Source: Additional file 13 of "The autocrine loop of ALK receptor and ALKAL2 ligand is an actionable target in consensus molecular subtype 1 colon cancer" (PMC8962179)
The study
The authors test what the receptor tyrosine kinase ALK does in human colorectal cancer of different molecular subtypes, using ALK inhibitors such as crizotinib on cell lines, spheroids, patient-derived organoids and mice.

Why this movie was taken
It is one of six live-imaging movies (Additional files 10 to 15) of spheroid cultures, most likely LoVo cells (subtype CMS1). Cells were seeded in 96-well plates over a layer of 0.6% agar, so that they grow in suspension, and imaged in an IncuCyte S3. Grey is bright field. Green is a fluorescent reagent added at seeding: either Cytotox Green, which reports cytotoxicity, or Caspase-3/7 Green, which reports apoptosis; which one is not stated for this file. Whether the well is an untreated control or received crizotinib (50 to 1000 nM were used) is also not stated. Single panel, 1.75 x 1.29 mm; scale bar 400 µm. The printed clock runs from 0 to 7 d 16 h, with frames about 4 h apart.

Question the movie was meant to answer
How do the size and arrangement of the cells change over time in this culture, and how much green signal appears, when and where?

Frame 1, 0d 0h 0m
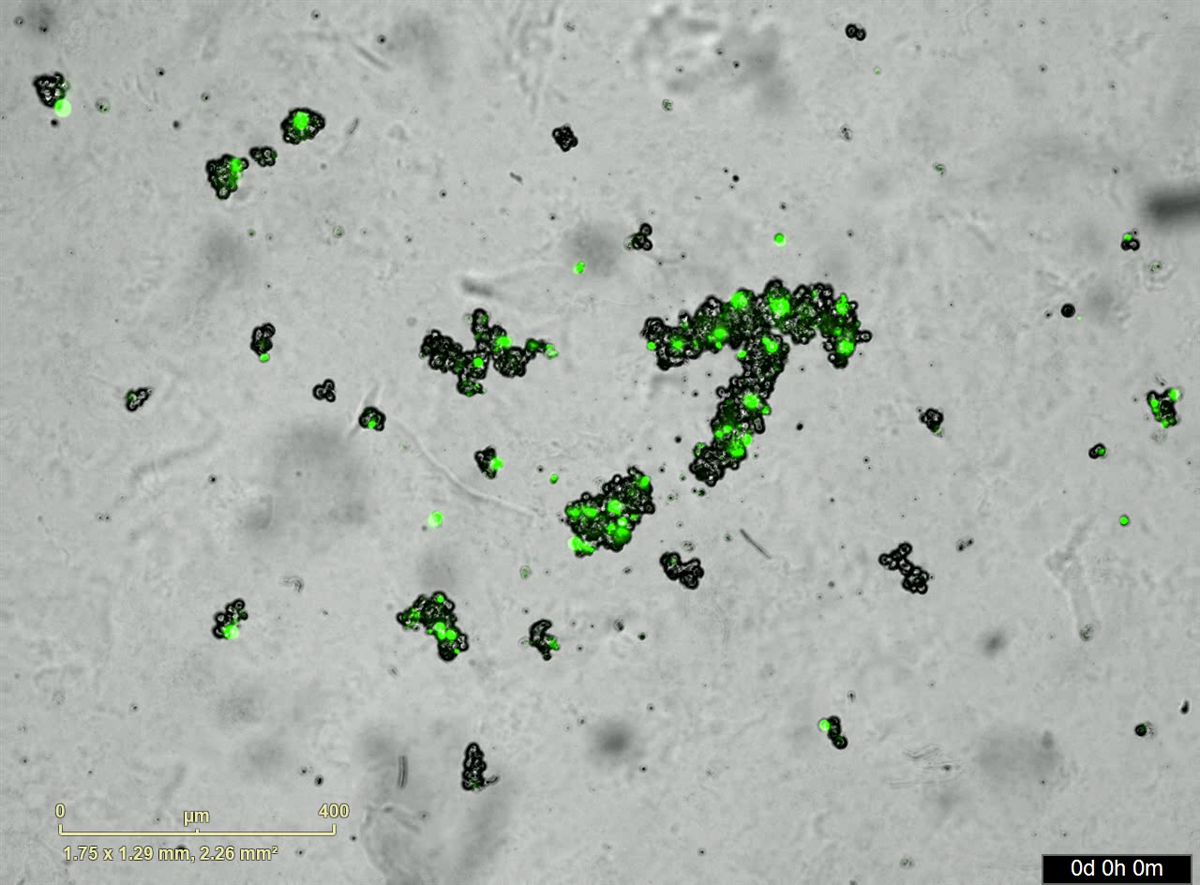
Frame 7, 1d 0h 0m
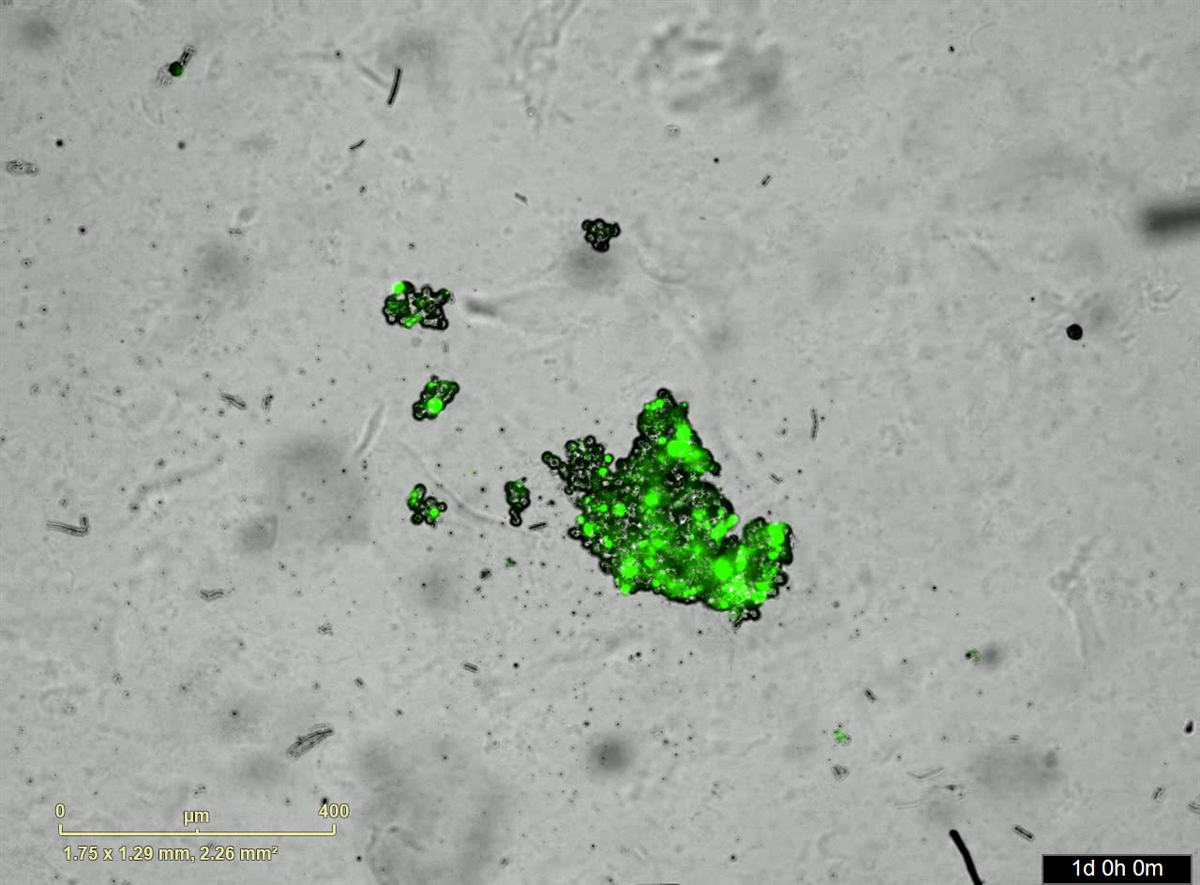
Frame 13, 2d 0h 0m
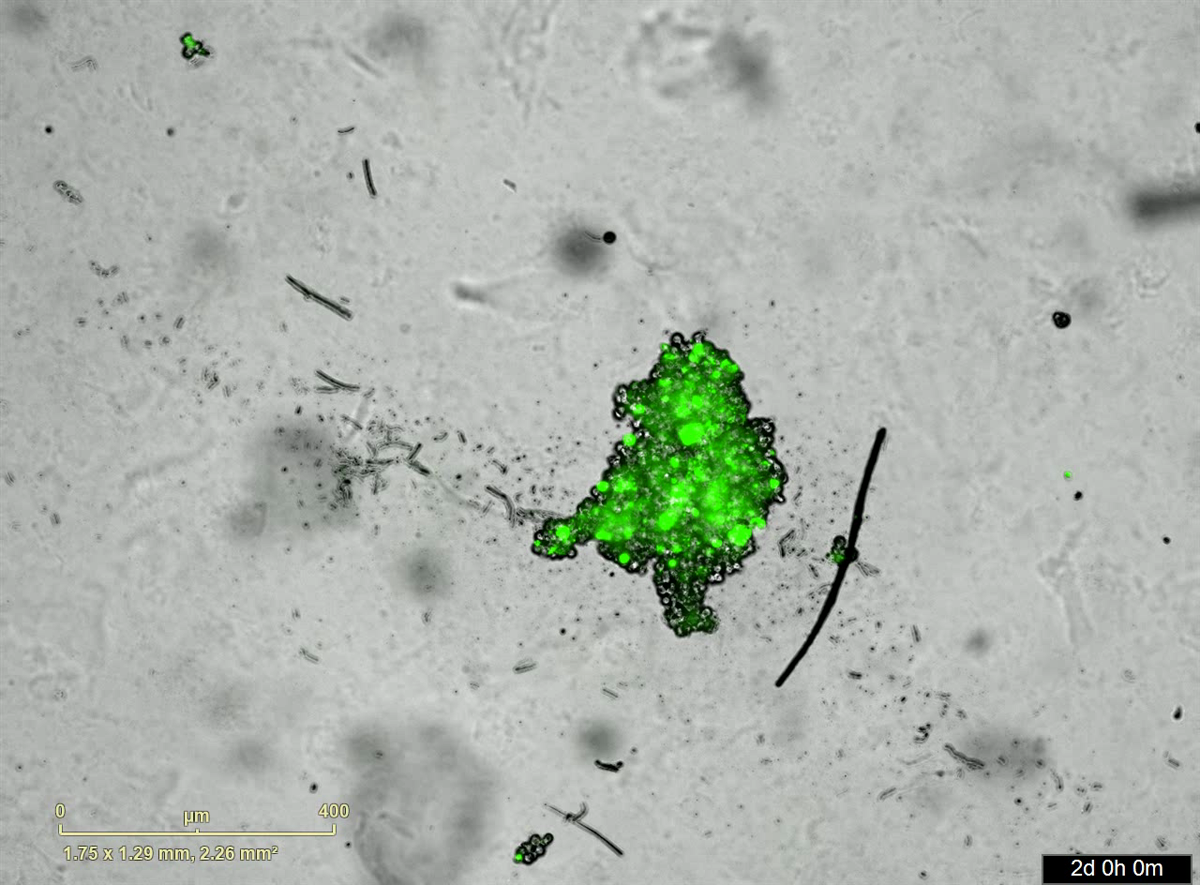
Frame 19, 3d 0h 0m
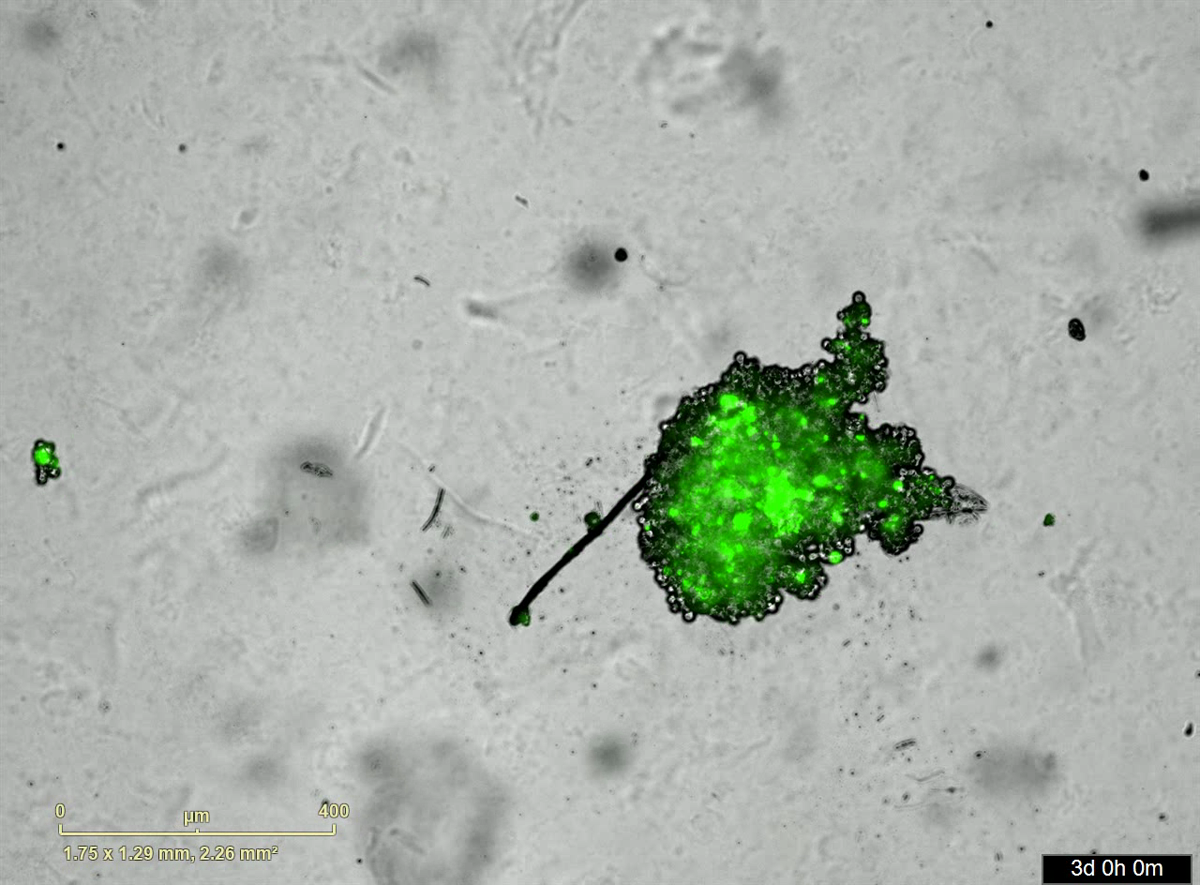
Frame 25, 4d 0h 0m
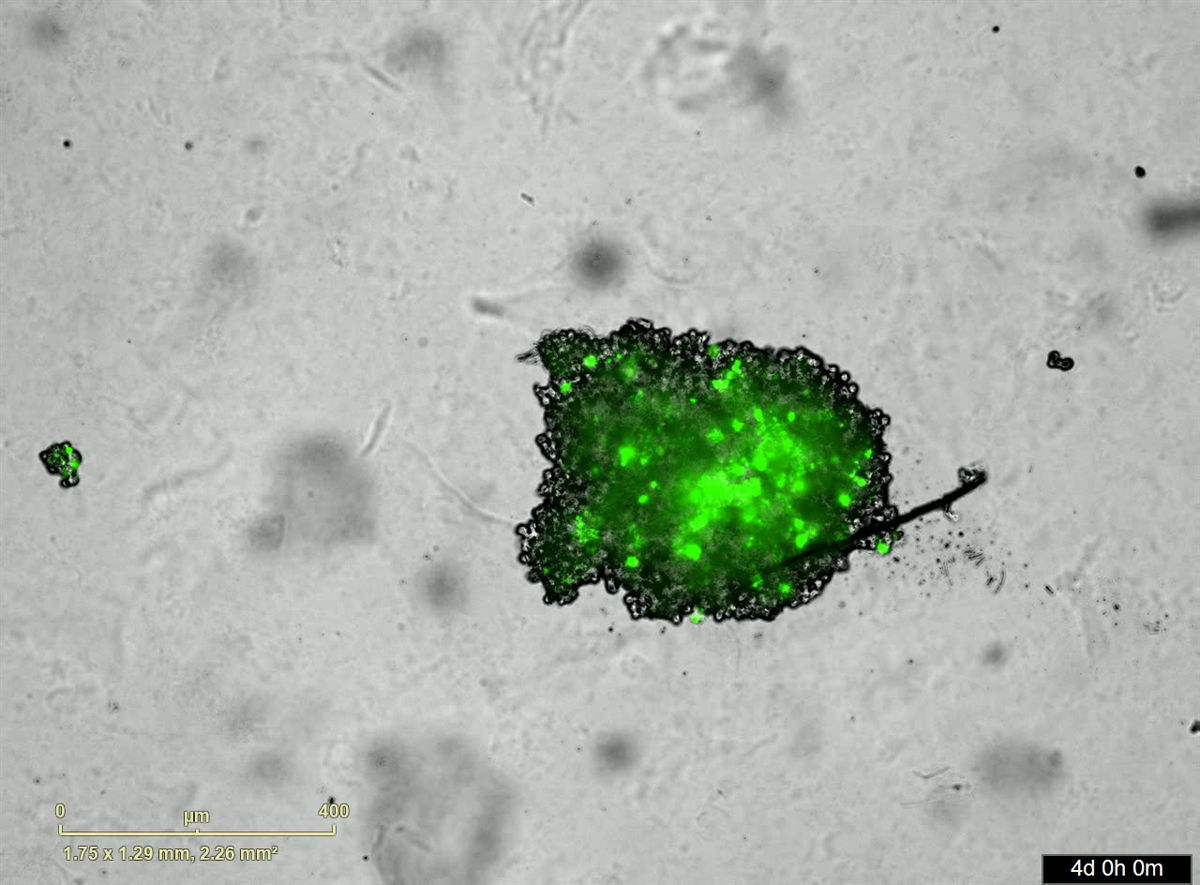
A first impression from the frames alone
A possible single founder cell slowly becomes a tiny unlabelled cluster outside the aggregate. Seen: one compact dark body, about one cell in size, stays at nearly the same place from 0d through about 3d. It looks elongated or double by about 3d 4h, three-lobed at 4d 0h, and is a cluster of roughly four or more rounded bodies by 7d 0h. It never shows obvious death reporter, and at 7d 16h it lies beside the aggregate's flank. Inference: if the first body is a cell, this is the nearest thing in the movie to visible proliferation. It would mean about two doublings in a week for a lone, suspended cell, with a lag of about 3 d and no death. The aggregate meanwhile multiplies its area, so contact or crowding may speed division more than it affects survival. The notes called it only a small clump near the flank and did not trace it back. It could instead be debris that caught drifting cells.

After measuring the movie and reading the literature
One floating cancer cell becomes a tiny colony
In what looks like the undrugged culture, one isolated round body, probably a single cancer cell, enlarged over a week into a cluster of about eight cells without showing the death dye, a single example of the floating growth already known for these cells.

The tests that would settle this cannot be run: there is no nuclear label, no proof of a single-cell start, one frame every 4 h and no second control event. A test for cells joining was run, and it is weak late in the track.

What is seen is one body, the only 1 of 7 small bodies at the start that could be followed; 5 of the others carried green and 1 unlabelled body was lost. It begins round, about 22 um wide with its rim, shows a second lobe at 56-60 h, is a chain of three or four bodies at about 4 d, and ends as roughly eight. Its area grows 4.7-fold before it touches the aggregate and 5.1-fold by the end, with no visible green. The first reader's trace is right; the three-day lag and the two doublings are not.

Division is the best inference (about 85%). Two inert particles nearby hardly change, and before its upward steps, up to f44, no object was closer than 178 um. But its area jumps both up (to +240 um2) and down (to -442 um2) between frames, so one late arrival could hide, and the founder may have been a doublet.

The well is very probably an untreated control, because its aggregate matches the control curve in Fig. 3D. In the four drug-like movies, 0 of 6 lone bodies with usable windows kept pace with this one, and a seventh was uninformative. That agrees with the paper but is no test: the windows are short, the bodies hand-picked, the treatments inferred, and the control count is one. File 10, the other control-like movie, has no usable lone body.

The idea that contact speeds division is untested. Summed field area rises 4.75-fold, like the loner, and after 5 d the loner gains more than the aggregate. From 3 d to 5 d the aggregate gains more (2.1-fold against 1.25-fold), and a clump at the left also outgrew the loner over f16-31. Fusion and unknown thickness prevent a conclusion. Reduced growth when aggregation is hindered is already published for lung cancer lines.

The source paper plots only the largest object, and its soft agar assays already show untreated LoVo colonies and their loss under inhibitors. Fig. 5 and Supplementary Fig. 4 add nothing on lone cells. Single-cell spheroid tracking in colorectal organoids is published with better controls. This is an ordinary single example and scores low.

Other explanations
(1) Cells drift in and stick: about 10% as the main cause; one or two late additions less easily excluded. For: clumps fuse often in this well, up-steps up to +240 um2. Against: no object within 178 um before the up-steps up to f44, matching down-steps. An object can, however, move far in 4 h.
(2) Opaque debris collecting cells: about 1%. Against: ring-shaped border from the first frames; true debris stays constant.
(3) Founder is a doublet: about 35%, compatible with growth. For: 22 um across. Against: circular outline in f1-f3.
(4) Swelling or unfolding without division: about 4%. For: much of the day 1-2 increase occurs while it is one body. Against: about eight bodies at the end.
(5) Contact speeds division: not shown and not excluded. Against it: summed area of all objects in the field rises 4.75-fold (101,858 to 483,858 um2), like the loner; from 5 d to the end the loner gains 2.2-fold and the aggregate 1.7-fold. For it: from 3 d to 5 d the aggregate gains 2.1-fold and the loner only 1.25-fold; over f16-31 a green-bearing clump at the left gains 1.55-fold (2392 to 3709 um2) and the loner 1.24-fold. Fusion and unknown thickness confound all of these.

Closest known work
NEAREST: PMC9883198 (opened, passages): colorectal organoid cells confirmed single and followed as spheroids, with widely varying growth, arrest and death; it excludes large starting cells as possible doublets. Same phenomenon with proper controls; differs in using patient organoid lines. What is left as new is only one uncontrolled example in LoVo-type culture, which is not a finding.
PMC8962179 (source; passages and figures opened): LoVo form colonies in soft agar and crizotinib prevents it; population counts only.
PMC2820017 (opened, passages): growth in suspension falls when aggregation is hindered, while survival does not correlate with aggregation; this is the reader's contact idea, in lung lines.
PMC2011235 (opened, first part): most soft-agar colonies from human tumours grew from pre-existing aggregates, a warning about founder identity.
PMC4904376, PMC12831780: search results only, not opened.

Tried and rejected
Brightness or focus drift (inert particles stable). A 3-day lag (area rises in day 1). A consistent growth advantage of the aggregate (reverses between 3-5 d and 5-7.7 d; the left clump points the other way). Long automatic tracks in treated movies as cell data: most were debris or switched objects; two of nine picked for close view were an edge object and a fixed blur and were dropped. Finding more lone bodies in this movie or in file 10: none usable. My first statement that area never steps: withdrawn after a check.

